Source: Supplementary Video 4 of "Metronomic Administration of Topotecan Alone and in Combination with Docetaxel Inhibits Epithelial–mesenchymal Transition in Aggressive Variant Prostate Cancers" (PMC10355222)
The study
The authors compare human prostate cancer cell lines by gene expression, stem-like markers and behaviour, and test low-dose frequent (metronomic) topotecan, conventional topotecan and docetaxel on them.

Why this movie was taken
It belongs to a microfluidic assay of cell entry into tight spaces. Cells were put in a seeding line of a PDMS device and left to adhere for 10 min; medium with 10% serum in another line served as chemoattractant. The parallel vertical lines are the microchannels. Channels were either 3 µm wide × 10 µm high or 10 × 10 µm; these look like the narrow type. The caption names neither cell line nor channel size: the cells are probably untreated PC-3 or PC-3M (a highly metastatic line related to PC-3), but this is unsure. Phase contrast, 10x, no fluorescent marker, single panel; one image every 10 min for 8 h, clock printed. Scale bar 50 µm.

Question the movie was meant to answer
Do cells next to the channel openings enter the channels during the recording, and how many?

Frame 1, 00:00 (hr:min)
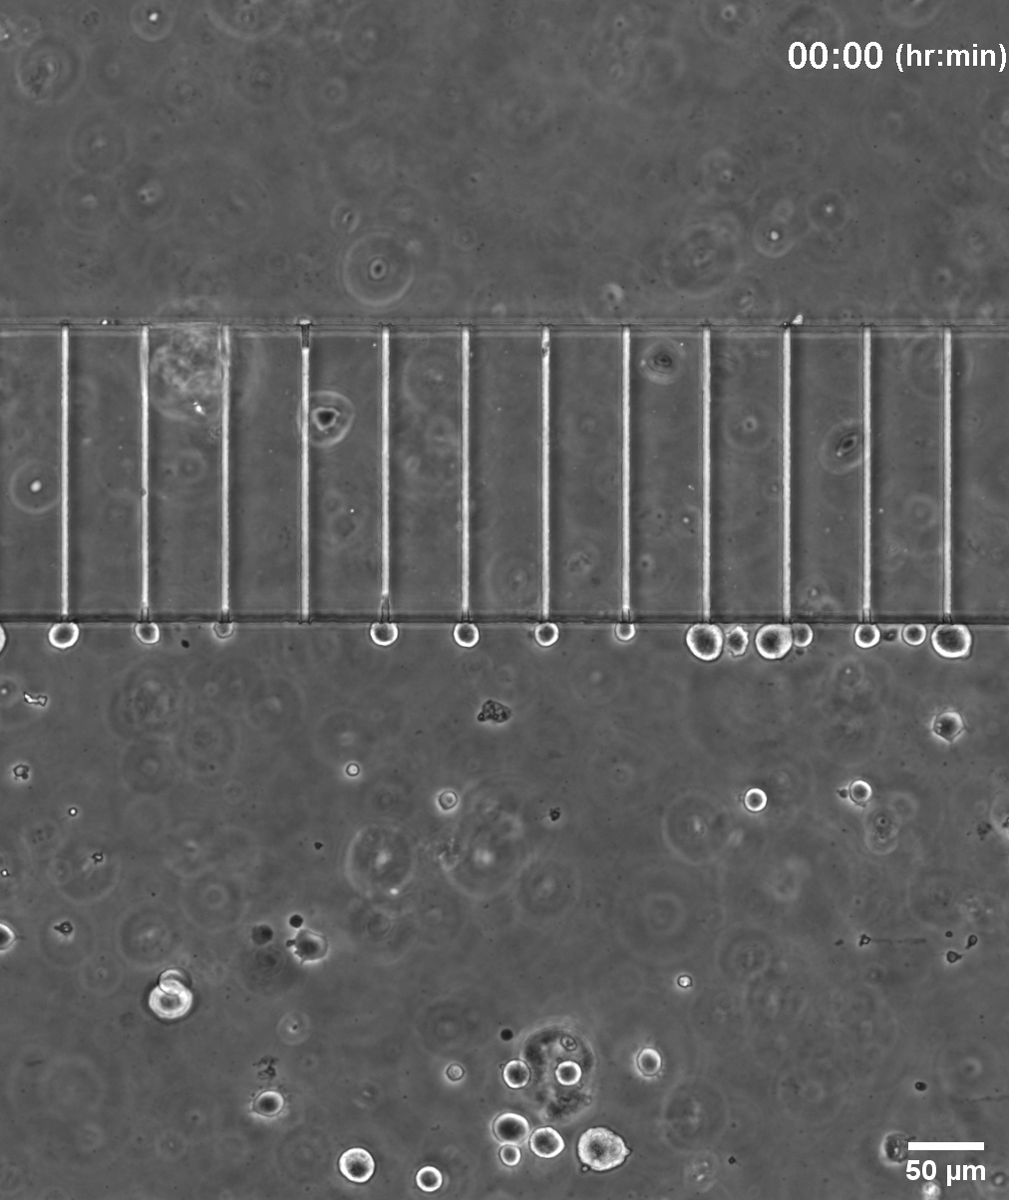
These are human prostate cancer cells, probably PC-3 or PC-3M, facing tight gaps like those an invading cell meets in tissue. To enter, a cell must adhere, push an actin-driven protrusion into the opening, grip the walls and use actomyosin contraction to bring its body through. Cytoplasm deforms easily; in breast cancer cells the nucleus limits whole-cell entry once a channel is smaller than about 7 × 5 µm, although cytoplasm protrudes at any width (PMC4567073). A 3 × 10 µm gap is slightly below that area. Serum in another line should provide a gradient of growth factors and lipids to direct this movement. The assay asks which cells at the openings commit to entry.

At this point the cells have been captured but have hardly begun to migrate. Eleven of the twelve visible channel mouths on the seeding side have a cell or small rounded body against them, most about 15–25 µm across, several times wider than a 3 µm channel. This alignment so soon after seeding probably reflects flow carrying cells to the openings rather than chemotaxis. Most cells are round and strongly refractile, so they are weakly spread, as expected after 10 minutes of adhesion; a few in the seeding line have irregular, less refractile edges that may be early spreading. Faint structure just inside a couple of mouths could be protrusions or cortex pressed in by flow, but no whole cell body is clearly inside a channel from this side. At the opposite, serum-side opening of channel four, a small capped body already has about 15 µm of its length inside, pointing toward the seeding line. The smallest bodies may be fragments or dying cells, so not every occupied mouth necessarily holds a cell able to enter.

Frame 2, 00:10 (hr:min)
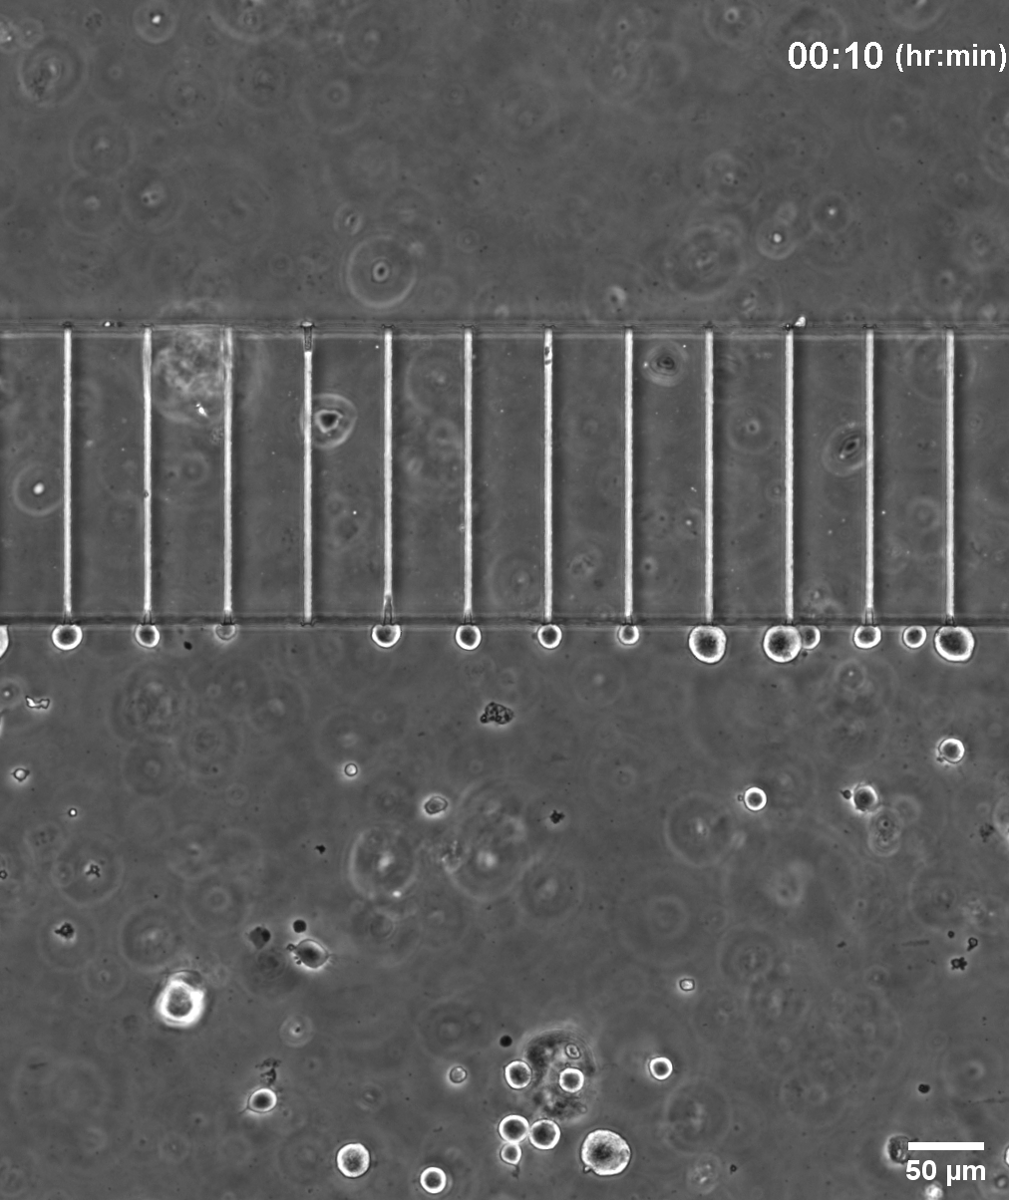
The cells are still building adhesion and testing their surroundings; none has committed its body to a channel. The same eleven mouths stay occupied, so these cells or fragments are lodged firmly enough not to drift off. At the fifth channel, the tapered structure just inside the mouth persists at about the same length, roughly 15 µm, beneath a still-round body. Its persistence fits cell material already in the gap, perhaps a stalled protrusion or cortex pushed in during seeding, but shows no clear advance.

Attachment elsewhere is less secure. The irregular body between the ninth and tenth mouths has gone, probably detached, and the large cell at the tenth has shifted a few micrometres. In the seeding line, one cell has become angular and another slightly elongated with short projections, consistent with early actin-driven spreading. Near the last channel, an angular cell has rounded and lies about 15 µm farther from the openings; weak adhesion and drift could explain this better than directed migration.

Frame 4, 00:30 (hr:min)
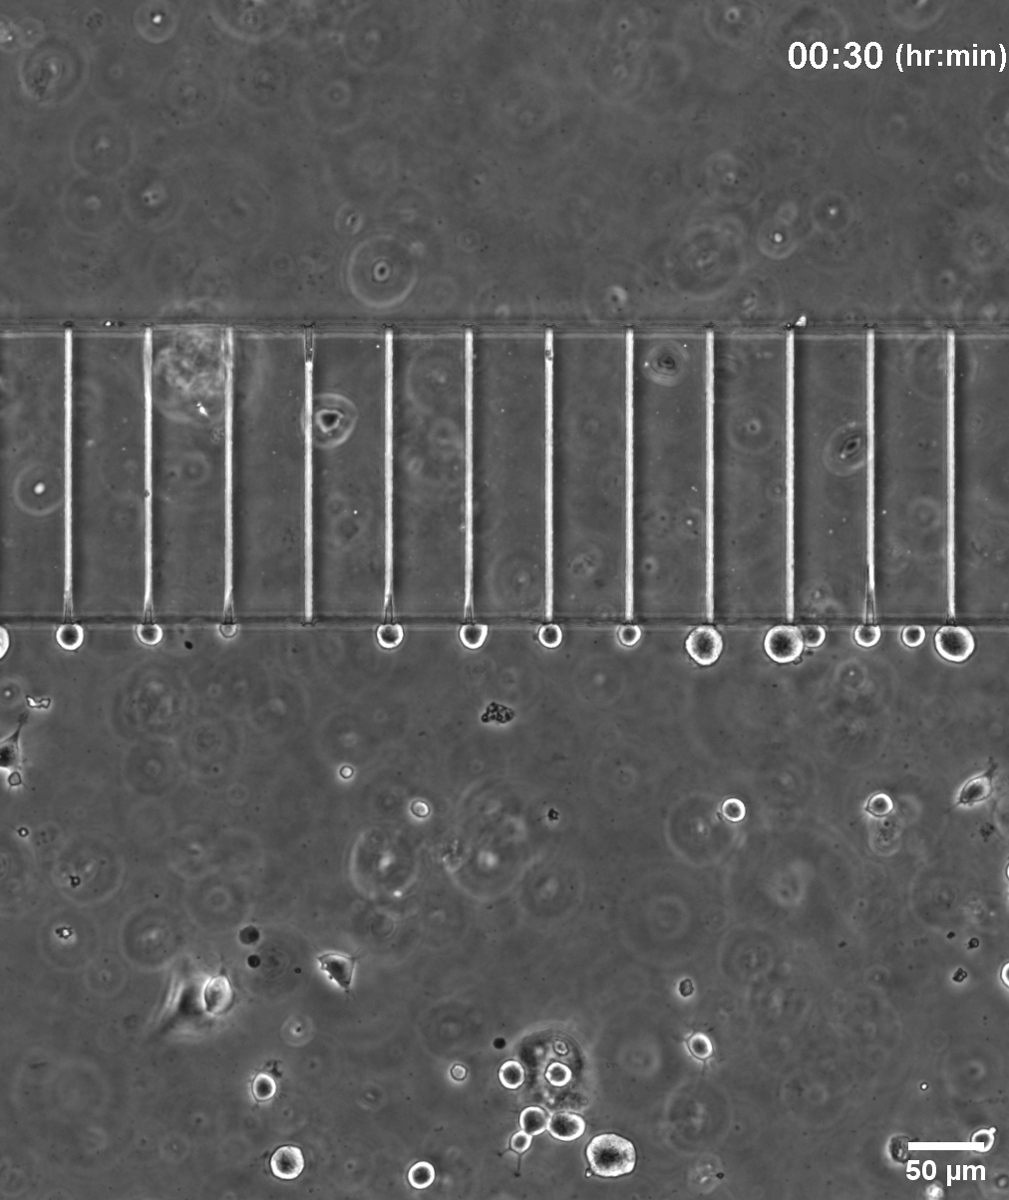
Several captured cells have begun probing the channels, extending thin protrusions while their bodies, presumably with the nuclei, stay outside. Tapered processes are now clear in channels one, two, three, five, six and eleven. The eleventh cell's process grew progressively from a small stub to roughly 35 µm in 20 minutes; most others reach 10–20 µm. This staggered growth favours active extension, probably by actin polymerisation, over passive loading, although pressure-driven blebbing or residual flow could contribute. It also makes active protrusion more likely for the fifth cell than I suggested earlier, though its process has barely lengthened.

The large cells at channels nine, ten and twelve show no comparable process. At the serum-side end of channel four, the small body loses its outer cap by 00:20 and slips wholly inside, pointing toward the seeding line and so away from the serum. It is about 25 µm long, only some 700 µm³ if it fills the gap, so it may be a small cell or a fragment, and pressure could have pushed it in.

In the seeding line, a large bright body that looked like two overlapping cells has spread a broad, thin sheet, and others have become angular or spindle-shaped, so adhesion and traction are probably developing here too. Because these cells spread away from the mouths, part of this activation is likely general recovery after seeding rather than a response to the serum gradient.

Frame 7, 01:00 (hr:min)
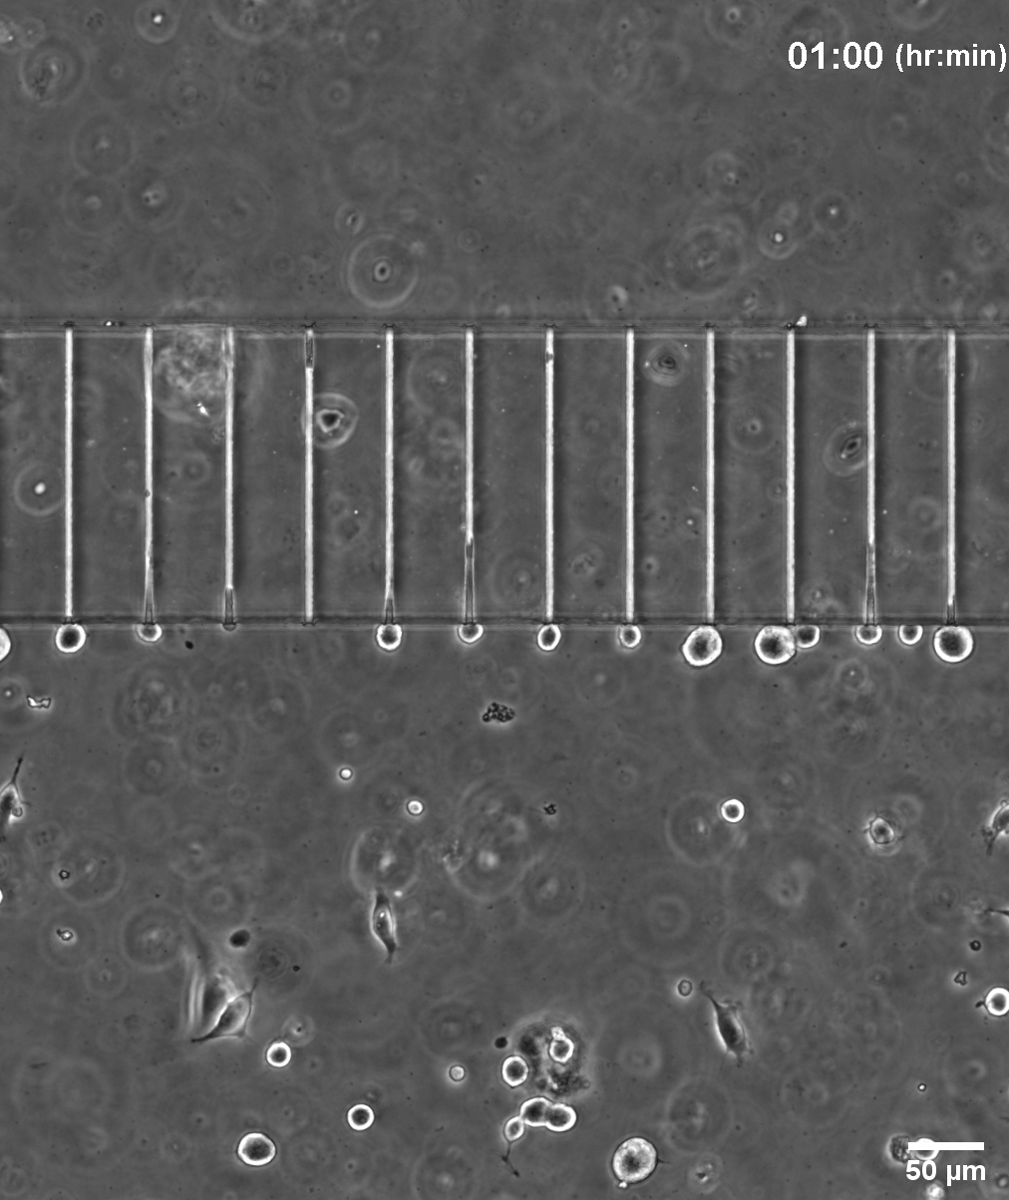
Some cells have moved from probing to loading their bodies into the gaps, while others withdraw. The sixth cell first shoots a very thin tip to about 40 µm within 10 minutes, lengthens it more slowly to about 55 µm, and only between 00:50 and 01:00 fills it with thicker cytoplasm as its outer body flattens into a cap. Protrusion and body transfer are therefore separate steps here. The eleventh cell advances more steadily to a similar depth as its body shrinks, and the second extends a thin tip to about 45 µm. In the third channel, the small body has almost disappeared into the gap, the nearest to complete entry, though it may be only a small cell or fragment. Wall traction and rear contraction probably drive this transfer; nuclear position cannot be seen.

Commitment remains reversible: the first cell's process reaches nearly 40 µm at 00:40 and is gone by 01:00, and the fifth's stalls. The large twelfth cell has started a short protrusion, so its size has not prevented probing.

In the seeding line, several cells polarise into spindles. One moves roughly 40 µm obliquely toward the channels, but others head elsewhere, which favours general motility over clear chemotaxis.

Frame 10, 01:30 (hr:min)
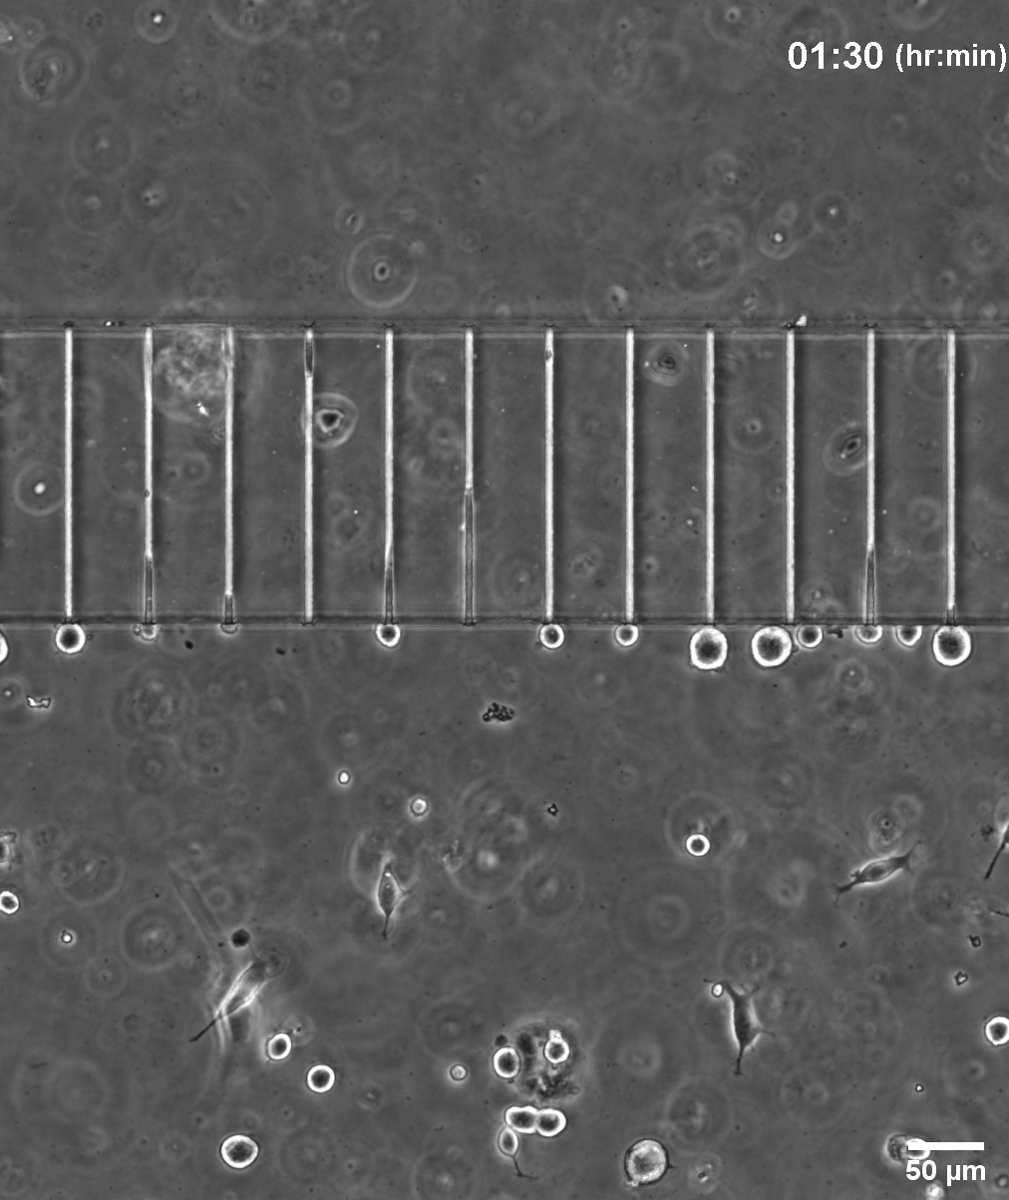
The sixth cell completes the first clear whole-body entry from the seeding side. Its front advances steadily from about 55 to 90 µm, while its outer cap shrinks and is gone by 01:30. This matched loss and gain argues against detachment. If it fills a 3 × 10 µm channel, 90 µm holds about 2,700 µm³, roughly the volume of a 17 µm sphere, so the nucleus is probably inside too, though unseen. Sustained wall traction with rear contraction would explain it.

The second cell now loads its body: the thin tip is replaced by a blunt, full-width front that reaches about 45 µm as its cap shrinks. The fifth cell breaks its stall, sending a tapered tip to about 55 µm with thicker cytoplasm behind it to nearly 40 µm and its body still outside. The eleventh holds near 50 µm with a persistent cap, possibly because its nucleus resists squeezing. The third also stalls, its process slightly shorter and its small cap still outside.

In the seeding line, a stubby cell polarises into a long spindle lying oblique to the channels, consistent with general motility, while round cells drift several tens of micrometres, still weakly adherent.

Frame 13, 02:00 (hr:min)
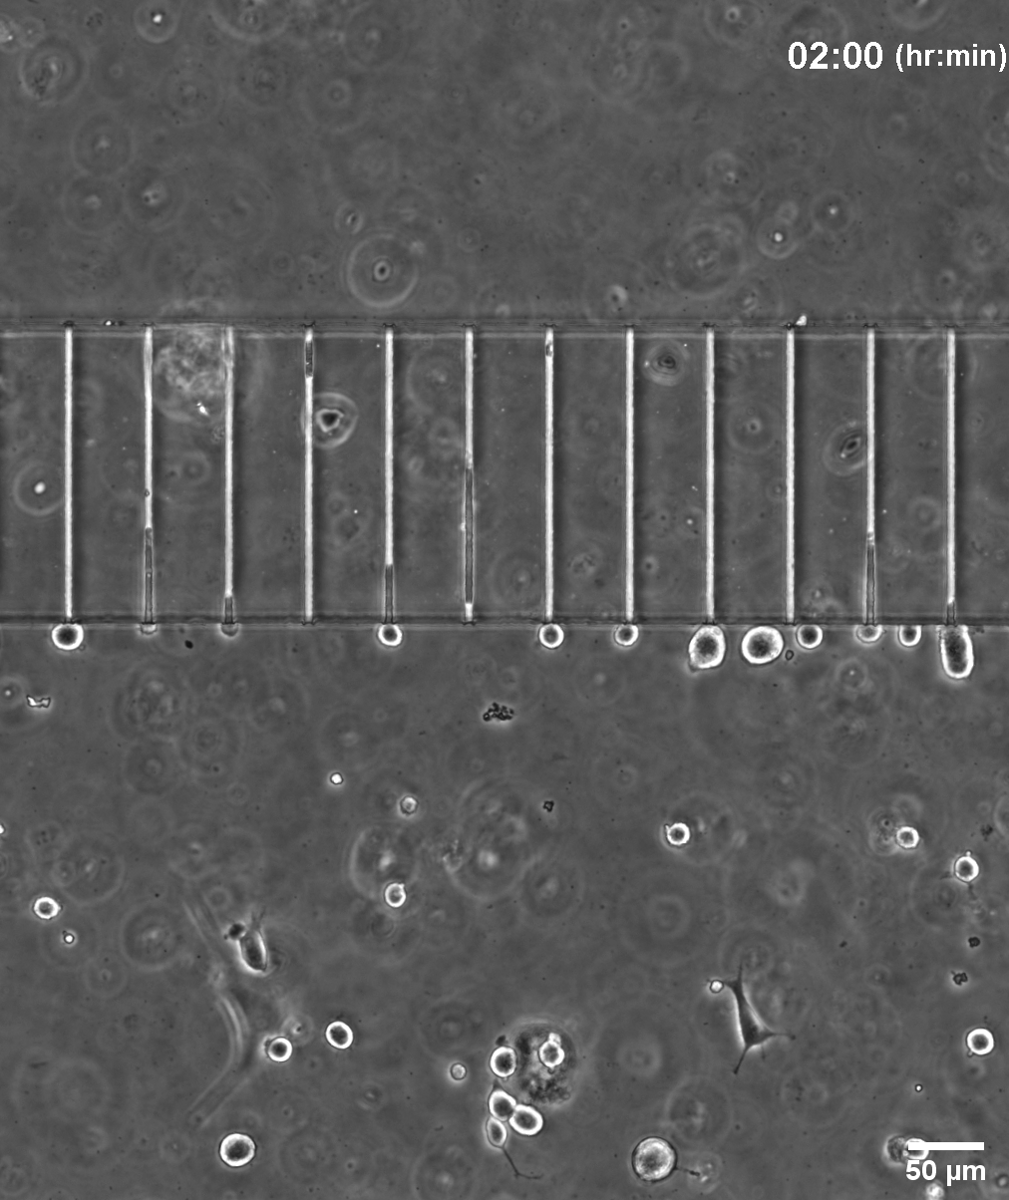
The sixth cell now migrates as a fully confined cell: its front advances about 15 µm while its rear clears the mouth by roughly 10 µm. Its length stays near 90 µm, so front extension and rear retraction are coupled, and the entry I reported is confirmed. The second cell pushes on to about 60 µm and the eleventh gains slightly, but both keep a cap outside. The fifth cell withdraws its thin tip by about 15 µm within 10 minutes, while the thicker segment behind holds near 40 µm, so it gives up the probe but keeps what it has loaded. The twelfth cell's large body lengthens along the channel axis, possibly polarising toward entry, though its process barely grows. The large tenth cell slides sideways toward the ninth and leaves its mouth uncovered without having probed it, so capture at an opening is not permanent.

In the seeding line, three spindle cells round up almost together, between 01:40 and 01:50. This synchrony makes mitosis unlikely; a shared disturbance such as flow, or a burst of contractility on weak adhesions, could explain it. The long oblique spindle also loses its tail and shortens, while one angular cell stays spread, so the response is not uniform.

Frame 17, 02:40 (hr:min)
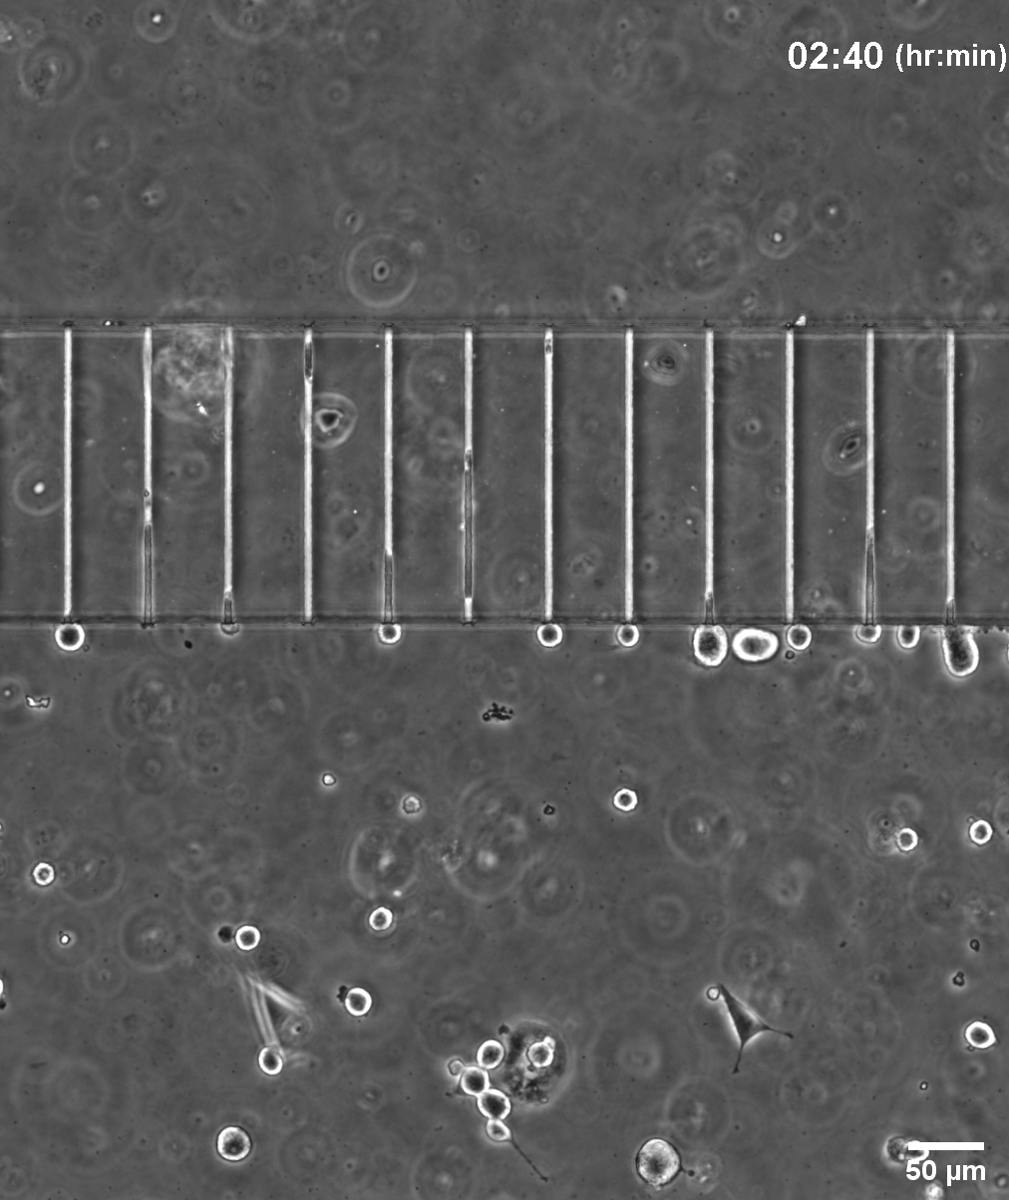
The second cell completes another whole-body entry: its small outer cap disappears while its front edges forward to about 65 µm. At this slow front speed, the last step is mainly rear transfer, probably actomyosin contraction pulling the trailing cortex in. The sixth cell keeps migrating inside, but gains only about 10 µm in 40 minutes, slower than before.

Commitment elsewhere is uneven. The fifth cell's blunt front creeps from about 40 to 46 µm with a round body still outside, so losing its thin tip was a pause in probing, not abandonment. The large ninth cell, inactive until now, starts a protrusion of about 20 µm, so readiness to probe varies widely in onset. The eleventh and third remain capped, and the twelfth shows no net entry. Mouth ten is still uncovered, with a small neighbouring cell edging toward it along the wall.

In the seeding line, the former long spindle rounds up completely and the rounded cells have not respread, several still drifting. This persistence favours weak adhesion over a brief contractile burst. Channel cells advance meanwhile, perhaps because confinement lets them brace against walls despite poor adhesion.

